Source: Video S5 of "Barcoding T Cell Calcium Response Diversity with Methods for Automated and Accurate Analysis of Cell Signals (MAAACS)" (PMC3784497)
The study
The authors load T cells with a fluorescent calcium indicator, film them by confocal microscopy on different stimulating surfaces, and develop software to track many moving cells and measure each one's calcium signal over time.

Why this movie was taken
It illustrates one processing step and is computed, not raw fluorescence. The cells are mouse 3A9 T hybridoma cells on COS-7 cells presenting a hen egg lysozyme (HEL) peptide on the MHC class II molecule I-Ak. The raw movie (Video S1) was median filtered and cells were detected with a disk mask; each detected cell was then redrawn as a small Gaussian peak at its position, with intensity equal to its integrated calcium-indicator signal. Spot size therefore does not show cell size or shape, and the COS-7 cells are not drawn. Single panel on a blue background, after a title card. Images every 7 s; the printed clock (min:s) ends at 34:53. Scale bar length is not stated for this video (the related figure uses 20 µm). Use of any inhibitor is not mentioned.

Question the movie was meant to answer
When each T cell is reduced to a spot, how do the positions and calcium signals of individual cells change over time?

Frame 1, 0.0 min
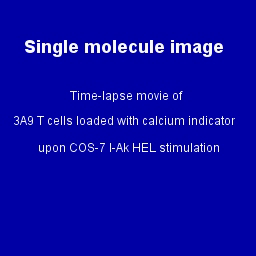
3A9 T hybridoma cells carry a T cell receptor that recognises a hen egg lysozyme peptide held in the MHC class II molecule I-Ak, here displayed by COS-7 cells acting as surrogate antigen-presenting cells. In T cells generally, receptor engagement activates Lck and ZAP-70, then PLCγ1, which makes IP3. IP3 empties calcium from the endoplasmic reticulum, and STIM proteins sense the loss and open Orai channels in the plasma membrane. The resulting calcium entry can sustain the signal and drive calcineurin and NFAT toward cytokine gene expression. Calcium also tends to slow a crawling T cell, helping it stay on the cell that triggered it.

The experiment asks when each T cell responds after meeting a COS-7 cell, how strongly, and whether its calcium holds, decays or oscillates, differences that a population average would hide. Each T cell will appear as one computed peak whose intensity reports its summed indicator signal, so "single molecule" on the card refers to the peak-like rendering, not to individual molecules.

No cell is shown yet: this frame is only the title card, so it gives no evidence about resting calcium, cell number or contact with the COS-7 cells.

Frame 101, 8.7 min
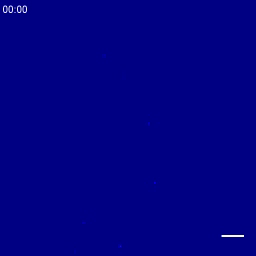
The recording starts here, at 00:00 on its own clock, and the few T cells detected so far give low calcium signals. About six or seven faint peaks lie far apart, so most 3A9 cells probably have not yet settled onto the COS-7 layer and into the confocal plane.

In resting T cells, plasma-membrane calcium pumps and the endoplasmic reticulum pump SERCA hold cytosolic calcium near 100 nM while Orai channels stay mostly closed. The weak peaks fit that state, with little receptor signalling yet. They are not equal, though: two cells in the lower half are somewhat brighter. Those two may have begun to respond, but they could equally hold more indicator or sit better in focus, because summed intensity mixes calcium with dye load and the amount of cell in the plane.

One frame cannot show a rise or movement, so this serves as the baseline. The COS-7 cells are not drawn, so contact cannot be judged.

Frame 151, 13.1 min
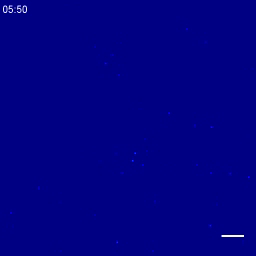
More T cells are settling into the imaged layer, and individual cells are starting to fire calcium spikes at different times. Detected cells rise from six or seven to about thirty-five, probably as suspended cells land on the COS-7 layer.

The clearest responder, toward the lower right, sits nearly still at a steady, modest signal from about 00:56, climbs from 03:02 to its highest level at about 03:20, stays high past 04:40 and drops far below its starting level by 05:08. It stays detected in place, so the fall is probably calcium clearance by pumps and SERCA rather than lost focus. A rise held for nearly two minutes fits IP3-driven store release joined by Orai entry, though its length alone cannot separate the two. Other cells flare at about 02:41, 04:47 and 04:54, so onset is asynchronous, as expected if each cell must find its own peptide–I-Ak. By 05:50 no strong signal remains, so there is no sustained population plateau.

The brighter cell near the bottom edge rises only slightly around 00:42 to 03:00, too little to tell an early response from a change of focus.

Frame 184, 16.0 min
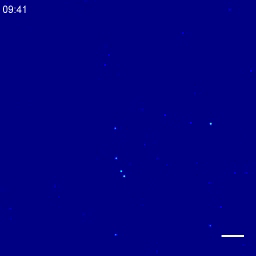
The T cells fire again after the lull at 05:50, in independent rises that come in waves rather than building a population plateau. About thirty-five cells stay detected, while strong peaks go from none at 05:50 to about five by 07:00, two around 08:24, and four to six at 09:41.

The clearest spike is in a nearly stationary cell right of centre, modest at 07:42, bright by 08:24 and back down by about 09:06. That fits a burst of store release, probably with Orai entry, cleared by SERCA and plasma-membrane pumps. Two central neighbours already rising by 05:22 flare fully together at 06:46; one then stays high past 08:00, so not every response is brief. In the raw recording they are joined end to end, so they may share one peptide-bearing COS-7 cell, or be one elongated cell detected twice. The lower-right cell that fired earlier fires again at 06:25 to 07:42, detected throughout, so one T cell can respond more than once.

Left of centre, a cell flares at 06:32, is lost by 07:35, and a peak returns about half a cell width away at 08:59. Raw signal almost disappears between them, so this may be a replacement cell. Below it, a long-dim cell brightens at 08:59; the close pair at 09:41 lies in one irregular bright body.

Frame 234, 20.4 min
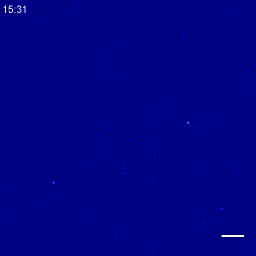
The 3A9 cells keep firing separate, mostly unsynchronised calcium rises, while the population returns repeatedly to a low signal. Strong peaks fall from about five at 09:41 to one at 10:37, reach four or five at 12:36, and number two by 15:31, with about thirty-five to forty cells detected. The count fluctuates without a trend.

Two cells near the centre are dim or undetected at 11:40, bright at 12:36 and dim by about 13:20. The central cell that flared at 06:46 responds a second time, but stays high from about 12:01 to 13:39, so neighbouring cells end their responses at different times. A cell right of centre rises at 14:49 and is still strong at 15:31, a longer response in which Orai entry probably takes part.

The lower-right cell flares at 10:23, decays slowly to its low level by 13:11, then rises again at 13:32 and settles at a moderately raised signal. Repeated rises in one continuously detected cell support renewed release and entry rather than a cell swap. The bottom-edge cell also spikes, from 13:25 to 14:28. Of the close pair, only one peak remains by about 10:37, which favours double detection of one cell, though two touching cells remain possible. That peak rises again at 12:43 and declines gradually.

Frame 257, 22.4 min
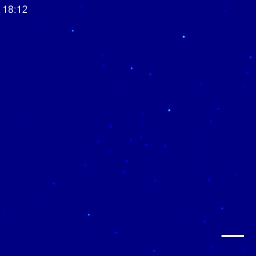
The T cells keep cycling between quiet and firing: almost every peak is low at 17:16, but about five are strong at 18:12. More cells are also being detected, up from about forty to about forty-five to fifty, so recruitment into the imaged layer has not finished. A cell in the upper right stays dim and nearly still through 17:51, then is at full strength by 18:05. A rise within 14 s fits rapid store release after receptor triggering.

Recovery differs between cells. A central cell is bright at 16:20 to 16:27 and lost by 16:48, whereas the cell right of centre, already high at 15:31, stays strong until about 16:40 and then fades in place, nearly gone by 17:30. It was raised for about two minutes in all, which suggests continued Orai entry or slower clearance. The lower-right cell remains moderately raised, well above the low level it reached at 13:11, so dye load alone does not explain its signal.

Two upper cells are bright at about 16:48, weak or undetected afterward, and bright again at nearly the same spots at 18:12. The raw recording keeps a dim signal at both spots between flares, which favours a second calcium rise in the same cells over replacement; their matching timing may be chance.

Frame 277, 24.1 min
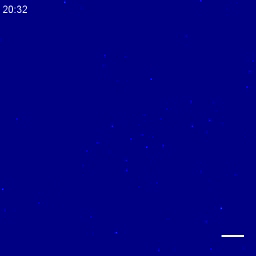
The T cells end this burst of spikes and return to a low signal: about five strong peaks at 18:12 have become none by 20:32, with the lower-right cell among the few still moderately raised. The upper-right cell stays bright to 18:33 but is dim in place by 19:01. Because it is still detected there, falling calcium is more likely than departure.

One cell right of centre gives a clear single transient. It is weak at 18:33, rises from 18:54, reaches its top by about 19:15, stays near it to 19:36, then declines until 20:32 while hardly moving. This smoother course suggests store release prolonged by Orai entry, then clearance by SERCA and plasma-membrane pumps.

A central cell is bright at 18:05 to 18:19, low by 18:33, bright again at 19:01 and weaker at 19:22. The raw recording shows signal there throughout, dipping to a low level before the second rise, so a repeated calcium release about 50 s after the first explains it better than a detection gap. Its neighbour, about two cell widths away, is bright only around 18:33, so even nearby cells can signal independently.

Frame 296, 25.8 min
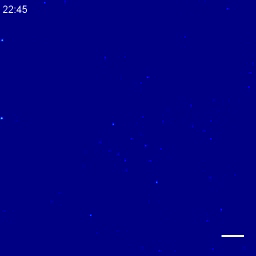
The 3A9 cells resume scattered firing after the quiet moment at 20:32, and one gives good evidence of repeated calcium release. This cell, right of centre, barely moves and stays detected throughout: it brightens at 20:46 to 21:07, dims by 21:35, brightens more strongly at 21:56 and is faint by 22:45. Two peaks about a minute apart in one cell fit calcium oscillation, with stores refilling between releases.

Spike length differs between cells. The bottom-edge cell jumps at 20:53, is near its maximum from 21:07 to past 21:35 and falls by 22:24; a signal held for over a minute suggests that Orai entry prolonged it. It drops well below its earlier modest level afterward, so that level was itself raised calcium rather than only dye load. A central cell peaks at about 22:03 but stays visible before and after, fitting brief release and clearance.

The long-raised lower-right cell looks slightly weaker, so its entry may be waning. The two bright peaks at the left margin differ: the raw recording shows a dim cell already in place before the upper one fires, so it is a responder, whereas the lower one enters the field already bright.

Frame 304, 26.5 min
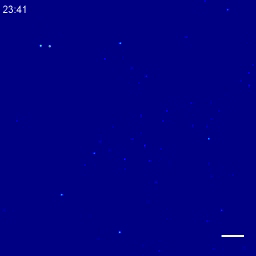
The 3A9 cells enter their busiest moment so far, about seven or eight strong peaks at 23:34 to 23:41, as several cells start calcium rises within a minute. Detected cells now number about fifty-five, so a larger population contributes. Two neighbours right of centre, weak at 22:45, both flare by 22:52. One fades by 23:20, while the other stays raised past 23:41. The raw recording shows separate, touching cells there beforehand. Their shared onset but unequal duration suggests a common trigger, perhaps one peptide-bearing COS-7 cell, with each cell handling its calcium differently; chance coincidence is possible.

The bottom-edge cell, briefly low after its previous response, flares again by 23:13, and a lower-left cell brightens at 23:13; both remain raised, outlasting the briefest spikes.

The strongest signals come from an upper-left pair, which reaches full strength together between 23:27 and 23:34. The raw recording shows two dim touching cells in place just before, so this is a response by cells already there, not the arrival of bright ones. Both left-margin cells fade near the edge, through calcium clearance or exit. The lower-right cell holds its moderate signal, so its calcium entry is probably continuing.

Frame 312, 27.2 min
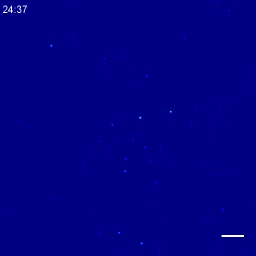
The 3A9 population replaces one set of responders with another, as strong peaks fall from about seven to four while the cells producing them change. The cell right of centre, still bright at 23:48, is faint by 24:02. The lower-left and top-centre cells also lose signal, consistent with calcium clearance.

Below centre, a dim cell flares by 24:02 and stays raised to 24:37 without moving, longer than the briefest spikes, suggesting continued Orai entry. The central cell is faint and nearly still through 24:16, then bright by 24:30, fitting rapid store release. A cell to its right, detected at the same place beforehand, brightens from 24:30 to 24:37. The bottom-edge cell has stayed raised for about 90 s but declines steadily, from near its peak at 23:13 to about 60% of it, so clearance is gaining on release and entry.

Of the upper-left pair, one peak is lost by 24:16 while the other persists but weakens. They are two touching bodies in the raw recording, and the lost one shrinks as it fades, so it probably leaves the focal plane. A new, closer pair at the bottom becomes one peak by 24:16; it lies in one irregular body, so it is probably a single cell detected twice.

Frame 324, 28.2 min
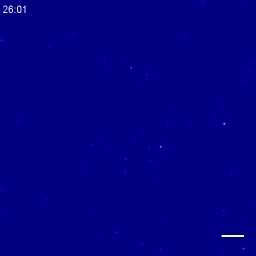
The 3A9 cells turn over their responders again without falling silent: about four strong peaks remain at 25:33 and at 26:01. The central cell and the one to its right, both strong at 24:37, weaken in place by 24:51 and are modest or lost by 25:19, consistent with calcium release followed by SERCA and pump clearance.

Other cells hold calcium longer. The bottom-edge cell declines smoothly without a second rise and is still moderately raised at 26:01, almost three minutes after onset, making sustained Orai entry likely. The separate cell to its right does brighten again, at 24:44 to 24:58, and fades by about 25:47. Left of centre, a cell flares by 24:51, stays strong to 25:19, then declines gradually while moving little; it is the second flare of a cell that also fired at 23:20.

The clearest new onset is in a nearly stationary cell right of centre, dim at first, brighter at 25:47 and strong by 26:01. The far-right cell is suddenly bright at 25:47, but the raw recording shows a dim cell already in that place, so it responded rather than arrived. The peak in the lower-right corner, bright from about 25:05, is also a cell detected there long before.

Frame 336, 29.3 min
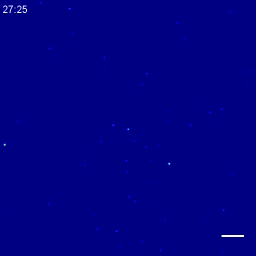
The 3A9 cells replace their active members again without building a shared plateau, and the clearest events are short spikes in cells that hardly move. The cell right of centre that fired at 26:01 peaks at about 26:08 to 26:15, is at about half strength by 26:29, dim by 26:43 and still detected at 27:25, so calcium clearance explains its fall better than departure. Further right, the cell that fired twice around 21 to 22 min rises again, from 26:36 to 27:18, so it has responded at least three times.

A central cell that flared at 24:30 flares again at 26:29 and fades by 26:57, visible at low signal in the raw recording between the two. A cell above centre fades by 26:29, flares at 26:57 almost in place and is lost by 27:25, dipping but never disappearing in between. Both patterns fit repeated release with store refilling. Near the centre, another cell stays raised from 26:29, perhaps through continued Orai entry, while its neighbour brightens only at about 27:18 to 27:25.

Another cell, right of and below centre, goes from modest at 27:11 to strong at 27:25. One of the strongest peaks, at the left margin, comes from a dim cell already visible there in the raw recording, so it responded in place rather than entering bright.

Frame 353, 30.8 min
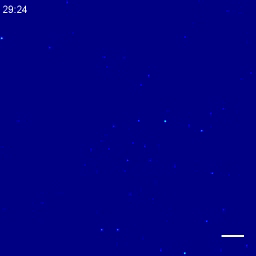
The 3A9 T cells pass through a quieter moment around 28:42, with two modest peaks, before a different set fires, and several cells spike again. One, right of and below centre, is bright at 27:39 to 28:07, fades by 28:49, then rises more weakly at 29:17 without moving. The central cell that fired at 24:30 and 26:29 fires at 27:46 and again at 29:17 to 29:24. It stays visible at low signal in the raw recording between peaks, so focus drift explains this poorly. Intervals of about 75 to 120 s fit calcium oscillation; in Jurkat T cells such oscillations draw on both IP3-receptor release and Orai-type channel entry (PMC10641176), so the spikes should not be credited to stores alone.

The cell right of centre that fired at 26:08 fires a second time, rising by 27:53, strong to 28:07 and low by 28:28. Other cells give single transients. The cell strong at 27:25 stays high to 27:46, weakens by 28:07 and then disappears even from the raw recording, so it probably leaves the plane. The left-margin cell declines gradually almost in place, favouring calcium clearance over departure. By 29:24, a previously dim cell right of centre has flared within 14 s, a fresh onset.

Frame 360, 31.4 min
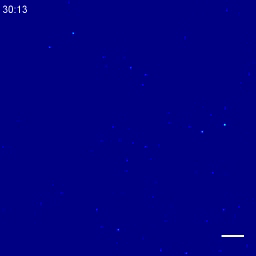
The 3A9 cells hand activity on once more, and two right-of-centre cells show the contrast between a single transient and a renewed rise. The cell that had just flared at 29:24 peaks at 29:31 to 29:38, then falls steadily to a faint peak by 30:06, still detected after only a slight shift. That complete spike, about a minute long, fits receptor-triggered calcium release and entry followed by SERCA and pump clearance. Its neighbour to the right dips at 29:31 to 29:38, climbs higher by 29:52 and is starting to weaken at 30:13, suggesting renewed release perhaps prolonged by Orai entry.

Two faint, stationary cells also fire: one at upper left is strong by 29:52, and one farther right jumps between 29:52 and 29:59. Both remain raised, outlasting the briefest spikes. The lower-right responder, by contrast, is highest at 29:31 to 29:38 and falls off by 29:59. The bottom-edge cell has risen again from about 29:17 and stays moderately raised.

The left-margin cell is bright at 29:38 and undetected at 29:59, but a dim cell stays in place in the raw recording, so calcium clearance is likelier than departure. It had fired at the same spot at 22:52 and 26:22, another repeat responder.

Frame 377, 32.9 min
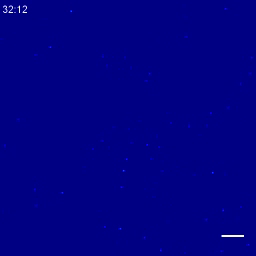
The 3A9 cells drift back to a low signal by 32:12 with only modest peaks left, after another round of unsynchronised responses.

The clearest is a nearly stationary cell just below centre, faint at 30:13, strong by 30:20 to 30:55, lower at 31:30, with a small rebound at 31:44, and still raised at 32:12. This fast rise and partial decline fits release followed by continuing Orai entry. By contrast, a cell right of centre rises modestly to a peak at 31:30 and has lost about a third of it by 32:12; it had already fired several times.

Renewed signalling also appears. A cell above centre fades after 30:13, rises again by 31:16, stays raised to 31:51 and is faint by 32:12. The strong far-right cell collapses by 30:41, recovers to about 80% of its earlier peak at 31:02, then fades below detection. Both spots keep a dim raw signal between peaks, so store refilling and re-release explain them better than focus drift. Left of centre, a cell flares at 31:30 to 31:37 and is low by 31:58.

One upper-left cell and the bottom-edge cell stay modestly raised throughout. The bottom-edge cell has been much dimmer in between its earlier flares, so its held signal is more likely real calcium elevation than dye load.

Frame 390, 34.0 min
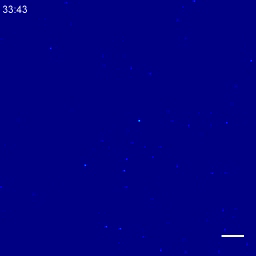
The 3A9 cells resume sparse, staggered firing, with only two prominent peaks by 33:43, and two cells clearly spike repeatedly. One just above centre, the cell that had fired four times since 24:30, flares at 32:26, is faint or undetected from 32:47 to 33:29, then flares at the same spot at 33:43; a dim cell stays in place there in the raw recording. Another, left of centre, follows its flare at 31:37 with peaks at 32:40 and about 33:43, dipping but staying detected between them. Its spacing of about a minute is the most regular seen. Calcium oscillation, with stores refilling between releases, therefore explains these repeats better than focus drift.

Nearby, another cell left of centre is strong from 32:47 to 33:15 and undetected by 33:43; it had fired before, at 23:20 and 24:51. A cell right of and below centre climbs at 32:54, peaks at 33:01 and declines gradually to a dim signal in place by 33:43, so calcium clearance is likelier than departure. A lower cell is strong only around 32:33 to 32:47.

The modest upper-left and bottom-edge signals persist, compatible with sustained calcium entry in cells that flared earlier.

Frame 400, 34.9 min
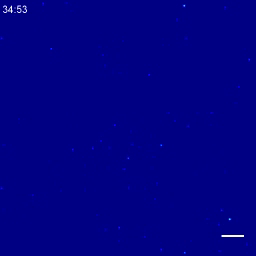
The 3A9 cells end the recording still firing separate calcium spikes rather than building a shared plateau. Of the two cells bright at 33:43, the one above centre is at half strength by 33:57 and gone from detection by 34:11, while the one left of centre declines more slowly and stays moderately raised. The field is quiet by 34:04.

Two close neighbours in the lower right, both faint at 34:04, brighten slightly and then flare together by 34:18, among the strongest signals seen. The raw recording shows two touching round cells, so their shared onset again hints at a common trigger, such as one peptide-bearing COS-7 cell. The lower cell is still bright at 34:53, suggesting continued calcium entry. The upper one loses its peak at 34:39 only because the two merge in detection; in the raw recording it is still bright then and fades over the next 14 s, consistent with calcium clearance.

By 34:53, three widely separated cells, at the top, right of centre and at the bottom, are brightening nearly in place; the one right of centre had already fired at 26:08 and 28:00. About seventy cells are now detected, and receptor triggering is probably still going on after 35 minutes, but the recording stops before their recovery.

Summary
3A9 T cells read the HEL peptide on I-Ak through their T cell receptors. In T cells generally, the receptor drives PLCγ1 and IP3 to empty calcium stores, STIM opens Orai channels, and SERCA and plasma-membrane pumps restore calcium. The movie reports only the summed indicator signal, so these steps are inferred, and spike length alone cannot separate release from entry.

At 00:00 about six or seven weak cells were detected, rising to about thirty-five by 05:50 and about seventy by 34:53, probably as cells kept settling into the imaged layer. Strong spikes began at about 02:40, each cell largely on its own schedule. Most rose within tens of seconds and stayed strong for under about a minute; some held longer, such as the bottom-edge cell, which decayed over almost three minutes from 23:13. The population swung between near quiet (05:50, 20:32, 32:12, 34:04) and several responders, seven or eight at 23:34 to 23:41, without a shared plateau. From 5 to 30 min strong flares grew only about in step with cell number, roughly 0.6 per detected cell per five minutes. A few cells, such as the lower-right one after about 13:30, passed from large spikes to a moderate, held signal.

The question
The movie answers it largely for cells that stay detected. Cells followed for ten minutes or more typically shifted by less than a cell width per ten minutes while their calcium rose and fell, mostly asynchronously. The bottom-edge and lower-right cells, detected almost throughout, each gave several separate rises. A cell right of centre peaked at about 20:50, 21:56, 27:04 and 28:49, with a weaker peak at 31:30. A single spike is shown by the cell flaring at 29:17 and faint by 30:06. Identity is less secure where peaks vanish or merge; in several such cases the raw recording shows a dim cell still in place. Intensity also mixes calcium with dye load and focus, and COS-7 contact is invisible, so onset relative to contact remains unanswered.

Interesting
1. Some T cells spike repeatedly. One near the centre fired at 24:30, 26:29, 27:46, 29:17, 32:26 and 33:43; one left of centre at 31:37, 32:40 and 33:43. Store release and refilling, cycling Orai entry (a major contributor in Jurkat T cells, PMC10641176) or repeated brief receptor engagement could explain this. Confidence is good for repetition, low for mechanism. Calcium-free medium or Orai block would separate the sources.

2. A few touching neighbours flare together (22:52, 23:34, 34:18), perhaps on one peptide-bearing COS-7 cell. Flares starting within 7 s of each other were more common than chance only at touching distance (five against about 1.6 expected after shuffling), and some pairs may be one cell detected twice. Confidence is low to moderate. Labelled I-Ak and a membrane marker would test it.

3. T cells often stay put after calcium falls; the upper-left cell is near the same spot at 23:41, 29:24 and 34:53 despite weakening. Adhesion may outlast the strong signal, the remaining moderate calcium may help hold the cell, or these cells may simply crawl little. Confidence is moderate for the immobility, low for its cause. Peptide-free COS-7 cells and LFA-1 or CD2 ligand controls would help.

